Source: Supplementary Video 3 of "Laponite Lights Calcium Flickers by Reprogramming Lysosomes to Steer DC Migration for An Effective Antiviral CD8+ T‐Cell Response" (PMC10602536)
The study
The authors treat cultured mouse dendritic cells (immune cells that take up antigen and present it to T cells) with Laponite, a synthetic silicate clay made of disc-like nanosheets about 28 nm wide and 1 nm thick. They test how it affects the cells' maturation, migration and ability to activate T cells, with a view to using it as a vaccine adjuvant.

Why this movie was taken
It is the Laponite-only condition in a set of live calcium recordings. Companion movies show cells in HBSS without Laponite, and cells given Laponite plus thapsigargin or the calcium chelator BAPTA-AM. Cells were loaded with Fluo-4AM (green, brighter when cytosolic calcium rises) and kept in calcium-free medium. The paper chose about 10 min after adding Laponite as the time for calcium detection and gives one image every 320 ms; at that rate 453 frames would last about 145 s, but no clock is visible in the frames supplied. Single panel, 100 by 100 pixels; no scale is given.

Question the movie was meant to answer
How does cytosolic calcium behave over time in a dendritic cell treated with Laponite?

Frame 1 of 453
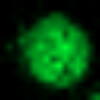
A single mouse dendritic cell fills most of the view, with the edge of a probable neighbour at the corner. Dendritic cells sample their surroundings by endocytosis and macropinocytosis, then mature, migrate and present antigen to T cells, and cytosolic calcium helps control these steps. At rest, SERCA pumps load calcium into the endoplasmic reticulum and plasma-membrane pumps expel it; stimulated cells can release the store through IP3 receptors. Because the medium lacks calcium, any sustained rise here should come mainly from internal stores, and store-operated entry could not refill them. The experiment asks whether Laponite, probably already bound or taken up, sets off such release.

The cell already carries Fluo-4 signal throughout its body, so it has retained the dye and its membrane is probably intact. The signal is uneven: brighter patches in the interior could be local calcium, thicker cytoplasm or dye trapped in organelles. The small dark pockets could be vacuoles or large endosomes, but noise at this coarse sampling leaves similar gaps, so one image does not show that the cell is ingesting; Laponite itself is unlabelled. Faint spots beyond one margin may be thin processes or shed fragments. With a single-wavelength dye and no pre-Laponite frame, this brightness is a starting point for comparison, not evidence that calcium is already raised.

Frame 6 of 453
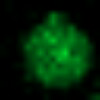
The dendritic cell is probably clearing calcium from its cytosol: its Fluo-4 signal falls by about a third across the whole body over some 1.6 s, if the stated rate holds. SERCA and plasma-membrane pumps could work this fast, which would mean the recording opened while calcium was raised. Bleaching is a poor explanation, because the companion cell without Laponite takes the whole recording, more than two minutes, to lose that much. The neighbour's edge dims too, so a focus shift or a simultaneous fall in the neighbour remains possible. The centre stays brighter than the periphery, perhaps because the cell is thicker there or its organelles hold more dye.

A short process now stands out at one margin. Its tip reaches no farther than before, so the flanking cytoplasm has probably dimmed rather than the process having grown. The dark pockets do not keep their positions from image to image, so most are noise or coarse sampling rather than vacuoles.

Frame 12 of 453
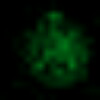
The dendritic cell finishes its fall in Fluo-4 signal, halving again over about 1.9 s and starting to level off in the last images. The decline is smooth, affects the whole body and slows as it approaches a floor, which is how calcium clearance behaves once release has stopped: SERCA returns calcium to the ER and plasma-membrane pumps expel it into the calcium-free medium. Bleaching should not stop at a floor while illumination continues. So the opening level was probably the falling phase of a calcium rise that began before the recording. The neighbour fades in parallel until its edge is barely detectable; it may have been clearing calcium too, though focus cannot be excluded. The cell margin becomes ragged, but its overall extent is kept, so the thin edge has probably dropped near the detection limit rather than retracted.

The process tip stays in place and fades less than the body, with one brief flare no larger than noise could give. Interior bright spots change from image to image; IP3-receptor puffs can be that brief, but so can noise. Only the off-centre brighter region recurs, fitting thicker cytoplasm or retained dye.

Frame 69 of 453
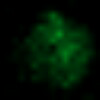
The dendritic cell's cytosolic calcium holds steady over this interval, about 18 s at the stated rate. Fluo-4 signal stays near one third of its opening level, with no whole-cell spike, travelling wave or oscillation. A level like this would fit ER leak and any residual IP3-receptor release being balanced by SERCA and plasma-membrane pumps, although total calcium should slowly drain into the calcium-free medium. Such a flat plateau means bleaching did not cause the opening drop, so calcium clearance is the best explanation.

The neighbour's edge brightens for about 3.5 s and fades again while this cell stays level. That is probably a calcium rise of its own, which would make calcium a single-cell event here rather than one imposed on the whole field.

The cell keeps a stable internal layout: a bright off-centre region, and on the other side a dimmer rounded area up to about half as wide as the cell. The dim area is probably an off-centre nucleus, with dye-rich cytoplasm and organelles beside it, though nothing stains the nucleus. Small spots elsewhere come and go without spreading, as noise would. The process stays attached as a bright rounded knob, with no extension or retraction.

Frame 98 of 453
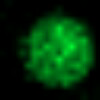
The dendritic cell fires a whole-cell calcium transient, the first whose rise is caught and the second if the opening fall was the tail of an earlier one. It stays near its low plateau for about 6.5 s, creeps up for some 2 s, then Fluo-4 signal doubles from centre to margin in about 1 s at the stated rate. With no calcium in the medium, the likely source is the ER: IP3 receptors open, and released calcium recruits neighbouring receptors faster than SERCA and plasma-membrane pumps can clear it. In other cells the slow foot of such signals is when local release events become frequent (PMC7253181). Laponite could have triggered IP3 production, but this movie alone cannot show that. No starting site or wave front is resolved.

The side that was dim in the quiet phase fills in almost to match the rest, so the probable nucleus shares the rise. The neighbour's edge brightened for about 2 s earlier in the interval but does not do so with this jump, so a general illumination change is unlikely and the two cells are out of step. The process has not brightened yet; it flickers too much for that to mean retraction. Whether the rise is a brief spike or sustained is not yet known.

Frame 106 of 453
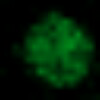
The dendritic cell shuts off its calcium rise, making it a brief transient rather than a sustained elevation. Fluo-4 signal peaks about 0.3 s into the interval at the stated rate, eases down for roughly a second, then falls faster across the body, so about two thirds of the rise is gone by the end. IP3 receptors probably close as high cytosolic calcium or a drop in ER calcium stops release, while SERCA refills the ER and plasma-membrane pumps expel the rest. Without external calcium, store-operated entry cannot prolong the signal. Calcium expelled into the medium is lost to the store, so later transients may weaken.

This fall has much the same shape as the opening one, which supports reading the opening as the end of an earlier transient. Bleaching cannot produce a rise and fall, the cell's outline barely changes, and the neighbour's faint edge does not follow, so a real calcium pulse explains this best. One side of the body looks dimmer as the decline begins, but this does not persist, so no clearance wave is established. The process is visible again while the body is still bright, so it has not retracted. The off-centre region remains relatively bright.

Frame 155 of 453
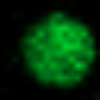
The dendritic cell fires another whole-cell calcium transient, about 18 s after the previous one at the stated rate. It first clears the remainder of the earlier rise within about 1 s, stays low for roughly 13 s, then Fluo-4 signal climbs from centre to margin in a little over 1 s. That quiet gap probably lets SERCA reload the ER and IP3 receptors recover from inhibition, so continuing IP3 could trigger another burst. This suggests repetitive release, but does not establish a regular rhythm or Laponite as its cause.

So strong a response in calcium-free medium means releasable calcium remains, so the store drain I anticipated is not yet limiting. The process brightens with the body, while the neighbour's edge barely changes, making a focus shift unconvincing. The tip's brief flare during the quiet phase did not spread. The off-centre region stays brightest throughout, but the dim rounded area gains proportionally most, as expected if calcium enters a nucleus that holds little signal at rest. No initiation site is resolved.

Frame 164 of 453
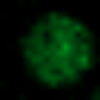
The dendritic cell shuts off this calcium transient much as it did the last. Fluo-4 signal eases down for about 1.3 s at the stated rate, then falls faster from centre to margin over roughly 1.6 s. Such similar declines suggest the same shut-off each time: probably IP3 receptors close while SERCA and plasma-membrane pumps clear the cytosol. Clearance therefore still works, and Laponite has not locked this cell into a sustained rise; about four fifths of the rise is gone, but the resting level is not quite reached.

The neighbour's edge does not dim with this cell, which argues against bleaching or a lamp change. The off-centre region remains among the brightest, which its higher resting signal explains; in proportion to its own rise it does not fade last. Bright spots shift between images, so no clearance front is established. The process stays detectable within its usual flicker, so its visibility gives no support to a focus shift.

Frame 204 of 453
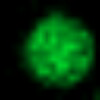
The dendritic cell fires its third caught whole-cell transient, about 15.5 s after the second at the stated rate, against about 18 s between the first two. After clearing the second within roughly 1.5 s, it stays low for about 10 s, then Fluo-4 signal climbs across the body in a little over 1 s. Three similarly spaced events make repetitive release more convincing: probably IP3 receptors recover while SERCA reloads the ER, until release ignites again. In calcium-free medium, this suggests efficient recycling, with no sign yet of store exhaustion.

The dimmer side, probably the nucleus, gains proportionally most, so the body looks evenly filled without having spread. The off-centre region fluctuates during the wait no more than noise would, so it is not an established trigger site. The neighbour's edge does not rise with the jump, arguing against a lamp change.

The process, a bright rounded knob until now, becomes narrower and fainter during the quiet phase and its tip reaches slightly farther from the body. It may be slowly extending, though a change in its tilt or focus would look similar.

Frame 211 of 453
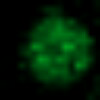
The dendritic cell shuts off its third caught transient. Fluo-4 signal peaks about 0.3 s into the interval at the stated rate, then declines steadily across the body over roughly 1.9 s. A third decline on a similar timescale fits the same shut-off, with calcium pumps outpacing a closing ER release. It also suggests that repeated release has not noticeably slowed clearance. The signal is still falling, so whether it returns to the earlier low level remains to be seen.

The off-centre region stays among the brightest as the rest fades, fitting thicker cytoplasm or dye held in organelles more simply than continuing local release. The centre ends darker than the patches around it, but only in the last image, so it does not show where clearance begins. The neighbour's edge flickers without following this decline, and the process stays detectable through the bright phase and the fall, so neither a lamp change nor focus drift explains the pulse.

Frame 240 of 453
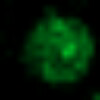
The dendritic cell begins a fourth whole-cell calcium rise, about 12 s after the third at the stated rate. It first finishes clearing the third within 1.6 s, stays low for roughly 6 s, creeps up for about 1.5 s, then Fluo-4 signal starts to climb across most of the body. The gaps between rises have shortened from about 18 to 15.5 to 12 s, so IP3 receptors probably recover sooner or IP3 has increased. Four events are too few to prove a trend, but store exhaustion still looks unlikely.

The rise is uneven so far: the off-centre region is brightest, while the probable nucleus opposite is still dim, so the rise may still be building. That region's fluctuations midway through the quiet phase did not ignite the cell, so it remains an unproven trigger site.

The process, now narrow and faint, stays visible as the body brightens, and its tip stands farther from the body margin than at the first transients, so slow extension remains likely. The neighbour's edge only flickers, with no clear change tied to this rise.

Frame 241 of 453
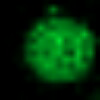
The dendritic cell drives most of its fourth whole-cell calcium rise within a single 0.32 s step at the stated rate. Fluo-4 signal above the quiet level more than doubles across the body, and the side that was still dim gains most, so frame 240 caught the rise before it was complete. This speed fits regenerative release: calcium from open IP3 receptors sensitises neighbouring ER receptors and outruns the pumps. In other fully active cells, calcium waves move at about 15 to 40 µm/s (PMC4300085), fast enough to cross a typical dendritic cell in about this time.

The off-centre region also brightens, although its small brightest patch breaks up and a dark pocket appears, as image noise would produce. Calcium could have risen first in the cytoplasm and then entered the probable nucleus on the dim side, but one step cannot separate that from a wave crossing the cell. The neighbour's edge does not brighten, making a shared optical cause or synchronous rise unlikely, while the process tip brightens with the body.

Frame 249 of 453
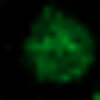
The dendritic cell shuts off its fourth caught calcium transient, so shorter gaps between rises have not fused them into a sustained elevation. Fluo-4 signal peaks about 0.3 s into the interval at the stated rate, stays fairly high for roughly another second, then drops across the body, most steeply in the last second. The delay before the steep fall fits IP3 receptors closing, after which SERCA and plasma-membrane pumps dominate. Clearance remains quick despite repeated rounds of release, but the low level is not yet clearly reached.

The neighbour's edge flickers from image to image without tracking this cell, which argues against bleaching or a lamp change but does not show a calcium rise of its own. The off-centre region is bright again and among the last to fade in absolute terms, as its higher resting signal predicts. The process flickers but remains in place, so it gives no sign of focus drift.

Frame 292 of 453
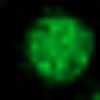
The dendritic cell fires its fifth caught whole-cell calcium transient, about 16 s after the fourth at the stated rate. This breaks the earlier run of shortening gaps, so my suggestion of faster receptor recovery or rising IP3 is not supported; irregularly timed release fits better. The cell clears the fourth transient within about 1.3 s and stays low for some 11 s. Fluo-4 signal then rises from centre to margin in about 1 s, probably when recovered IP3 receptors reignite a reloaded ER. A release this strong in calcium-free medium still argues against store exhaustion.

The rounded area beside the off-centre region was darkest during the quiet phase but now fills until it nearly matches the rest. It therefore contains dye and is not a vacuole; an off-centre nucleus that shares each calcium rise is the likelier identity. The off-centre region shows no clear build-up before the jump, so it remains unproven as a trigger.

The neighbour's edge brightens gradually through the quiet phase and does not jump with this cell. The process stays in place beside the bright body.

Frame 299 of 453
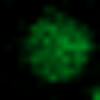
The dendritic cell shuts off its fifth calcium transient, again keeping the rise to a pulse. Fluo-4 signal stays near its peak for about 0.6 s at the stated rate, then falls throughout the body over roughly 1.6 s, much like earlier declines. IP3 receptor inhibition by high calcium or a brief drop in ER calcium probably ends release, letting SERCA and plasma-membrane pumps prevail. Five similar shut-offs suggest that the intervals vary more than the pulse itself. In other immune cells, repeated pulses can activate calcineurin and NFAT without prolonged calcium overload; whether that happens here is unknown.

Cytoplasm between the centre and one margin is the last to fade, but its bright spots shift between images, so this does not establish slower local clearance. The neighbour's edge dims, then flickers back without following this decline, arguing against a lamp change. The process stays detectable through most of the bright phase, which weakens focus drift as the main explanation.

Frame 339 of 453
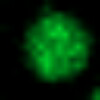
The dendritic cell fires its sixth caught whole-cell calcium transient, about 15 s after the fifth at the stated rate. It clears the fifth within about 1.3 s, stays low for some 10 s, then Fluo-4 signal climbs from centre to margin in a little over 1 s. Successive gaps now run at roughly 18, 15.5, 12, 16 and 15 s, fitting recurrent but loosely timed release. Probably ER refilling and IP3-receptor recovery set a minimum wait, and chance channel openings then decide when release ignites, as modelled for other cells (PMC2917103). Another strong pulse without external calcium suggests that much of what is released is recaptured.

The rounded area opposite the off-centre region, darkest during the quiet phase, now holds some of the brightest signal. If it is the nucleus, calcium reaches it almost as fully as the cytoplasm, where it could influence gene control. The persistent patch shows no clear build-up before the jump and gains no support as a trigger. The neighbour's edge keeps brightening gradually without following the pulse, and the process stays faintly visible beside the bright body, so neither a lamp change nor focus drift explains the rise well.

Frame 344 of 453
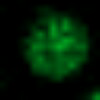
The dendritic cell is shutting off its sixth caught calcium transient, so release still ends in a pulse rather than building into a sustained rise. Fluo-4 signal declines gently across the body for about 1 s at the stated rate, then drops more steeply, and is still about halfway above the quiet-phase level. The slow start probably reflects IP3 receptors still releasing some calcium against SERCA and plasma-membrane pumps; once they close, clearance dominates. Mitochondrial uptake may help, and Fluo-4, itself a calcium buffer, may slow the apparent fall.

A small spot in the interior flares once during the decline without spreading; it could be a last local release, but lasting one image it is equally likely noise. The process stays in place within its usual flicker, so it does not point to focus drift. The neighbour's edge keeps brightening slowly and does not fall with this cell. That slow gain may only mean that more of the neighbour is entering view, but bleaching or a lamp change would not explain this fall.

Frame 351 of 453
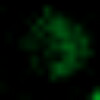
The dendritic cell finishes clearing its sixth caught transient and returns to its quiet level. Fluo-4 signal falls over about 1.6 s at the stated rate, then changes little, as expected once pumps have removed most released calcium and uptake again balances leak. The return after so many rounds suggests clearance still works, and presumably reloads the ER for another release. The quiet level itself is about a third lower than at the start; dye loss or bleaching could do this, since the companion cell without Laponite dims by about as much without pulsing.

Clearance looks uneven, with the side opposite the off-centre region ending darkest. In proportion to its own rise, however, that side clears at about the same rate. It is the rounded area that is dim between all pulses, probably the nucleus, so the contrast reflects resting dye signal rather than faster pumping there. The off-centre region's late flare does not spread, so leftover local release remains unproven. The neighbour's edge does not dim with this cell, and the process is still present, so it has not retracted.

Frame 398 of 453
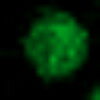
The dendritic cell fires its seventh caught whole-cell calcium transient, about 19 s after the sixth at the stated rate, the longest gap so far. It stays low for some 13.5 s, creeps up for about 1 s, then Fluo-4 signal climbs steeply from centre to margin, probably as IP3 receptors reignite a reloaded ER. The longer wait could mean that calcium lost to the medium is slowing refilling, or that IP3 is falling, but the first gap was nearly as long, so loosely timed release still explains it. The store still holds enough for a cell-wide response.

The probable nucleus, dark after the sixth transient, fills with signal, though less brightly than the off-centre side so far, so the rise may be incomplete. During the wait, the off-centre region fluctuates only at noise level and a small spot near one margin appears in two successive views; neither ignites the cell, so no trigger site emerges.

The cell's margin nearest the neighbour has drawn back while the neighbour's edge has advanced by about as much. Both therefore probably shift together, so the neighbour's slow brightening mostly means that more of it has entered view. It does not jump with this transient, arguing against a lamp change.

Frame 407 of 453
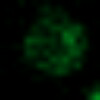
The dendritic cell completes its seventh caught calcium rise and then shuts it off. Fluo-4 signal peaks about 0.3 s into the interval at the stated rate, eases down for roughly 0.6 s, then falls throughout the body over some 1.9 s, nearly to the quiet level. Closing IP3 receptors and continued pumping probably explain this, and clearance is no slower than before despite the long wait. The peak is dimmer than the first ones, but so is the quiet level; the rise is still about threefold, so weaker release is not indicated.

The side that was dimmer at frame 398 catches up at the peak, so the rise was unfinished. The fourth rise also showed the off-centre region ahead and the opposite side late. In this decline the same side is late again, holding its signal slightly longer. A nucleus that receives calcium from the cytoplasm and returns it would lag on both the rise and the fall, so this fits better than a wave starting in the off-centre region. The lag is at most about one image, so it remains tentative.

The neighbour's edge flickers but does not fall with this cell, so a shared optical cause is unlikely.

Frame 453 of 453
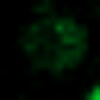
The dendritic cell finishes clearing its seventh caught transient within about 1 s at the stated rate, then stays low to the end of the movie with no eighth rise seen. About 17.6 s have passed since the seventh was caught rising. The longest earlier gap was about 19 s, so this fits ordinary ER refilling and IP3-receptor recovery; it does not show that the store is empty or signalling has stopped.

Fluo-4 signal persists mainly on the off-centre side for the whole wait, leaving the rounded opposite area dark. This is the resting layout seen between all pulses, fitting dye-rich cytoplasm and organelles beside an off-centre nucleus rather than continuing local release. A small spot flares nearby in the last image, perhaps an IP3-receptor puff, but could be noise. The neighbour's edge ends brighter mainly because more of it has come into view.

Overall, this cell shows recurrent, loosely timed pulses, probably store-driven in calcium-free medium. The companion cell without Laponite and the one with BAPTA-AM do not pulse, but one cell per condition cannot prove that Laponite is the cause.

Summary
Dendritic cells load calcium into the ER with SERCA and can release it through IP3 receptors. With no external calcium, this cell's rises probably come mainly from stores. The recording opens with bright Fluo-4 signal that falls over the first 3.5 s. Its height and speed match the later declines, so it is almost certainly the tail of an earlier pulse. After a quiet period, the cell fires seven more whole-cell transients, half-risen at about 31, 49, 65, 77, 93, 107 and 127 s (at the stated rate). Gaps of about 12 to 19 s suggest recurrent but loosely timed release.

Each pulse follows a slow foot, rises mostly within about 1 s, lasts about 2.1 to 2.4 s at half height and falls over roughly 2 to 2.7 s. Receptor closure and pumping probably end it, and the quiet gap probably allows refilling and receptor recovery. Peak and quiet levels both drift down, but each rise stays about threefold, so release does not clearly weaken. Dye loss or bleaching could explain the drift. The cell stays low from about 131 s to 145 s.

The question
Cytosolic calcium in this Laponite-treated cell behaves as repeated, brief, whole-cell pulses that return to a low level, not as a sustained rise. Frames 98, 155, 204, 240–241, 292, 339 and 398 show the rises; frames 106, 164, 211, 249, 299, 344–351 and 407 show the declines. Frame 453 shows the final low level.

The movie answers the question for one cell. Fluo-4 gives relative rather than absolute calcium, and there is no pre-Laponite baseline. The companion cell in HBSS without Laponite and the one with BAPTA-AM show no pulses, which fits a Laponite effect on calcium. But there is one cell per condition, and neutrophil-like cells can pulse spontaneously (PMC12354650). The thapsigargin companion complicates the mechanism: that cell still fires six pulses of about twofold, 16 to 33 s apart, with declines about as fast. A full SERCA block should have emptied the ER and slowed clearance, so either the block was incomplete or SERCA-driven ER cycling is not the whole explanation.

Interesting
1. A rounded area about half as wide as the cell is dim between pulses but fills about fivefold and nearly matches the rest at each peak, while the bright side rises about twofold. It lags on average by less than 0.1 s on the rise and about 0.15 s on the fall. It is probably an off-centre nucleus following cytosolic calcium, rather than the far side of a wave. Confidence is moderate for the nucleus and low for the lag, which is shorter than one image and could partly reflect dye behaviour. Test with a nuclear stain and faster ratiometric imaging.

2. The neighbour brightens for about 3.5 s near 12 to 15 s and for about 2 s near 24 to 26 s, while the main cell is quiet. Neighbouring cells probably pulse independently. Confidence is moderate, since only an edge is visible. Its later, steady brightening is different: the two cells shift together and more of it enters view. Test by recording many whole cells with a calcium-insensitive dye.

3. The process changes from a bright rounded knob to a narrow, fainter projection between about 48 and 75 s, its tip moving outward by about 5% of the cell's height while the opposite margin barely moves. This may be slow extension. Confidence is low, as tilt or focus could mimic it; the opposite margin's later shift is mostly shared with the neighbour and is not evidence of polarisation. Test with a membrane dye, z-stacks and longer recording.

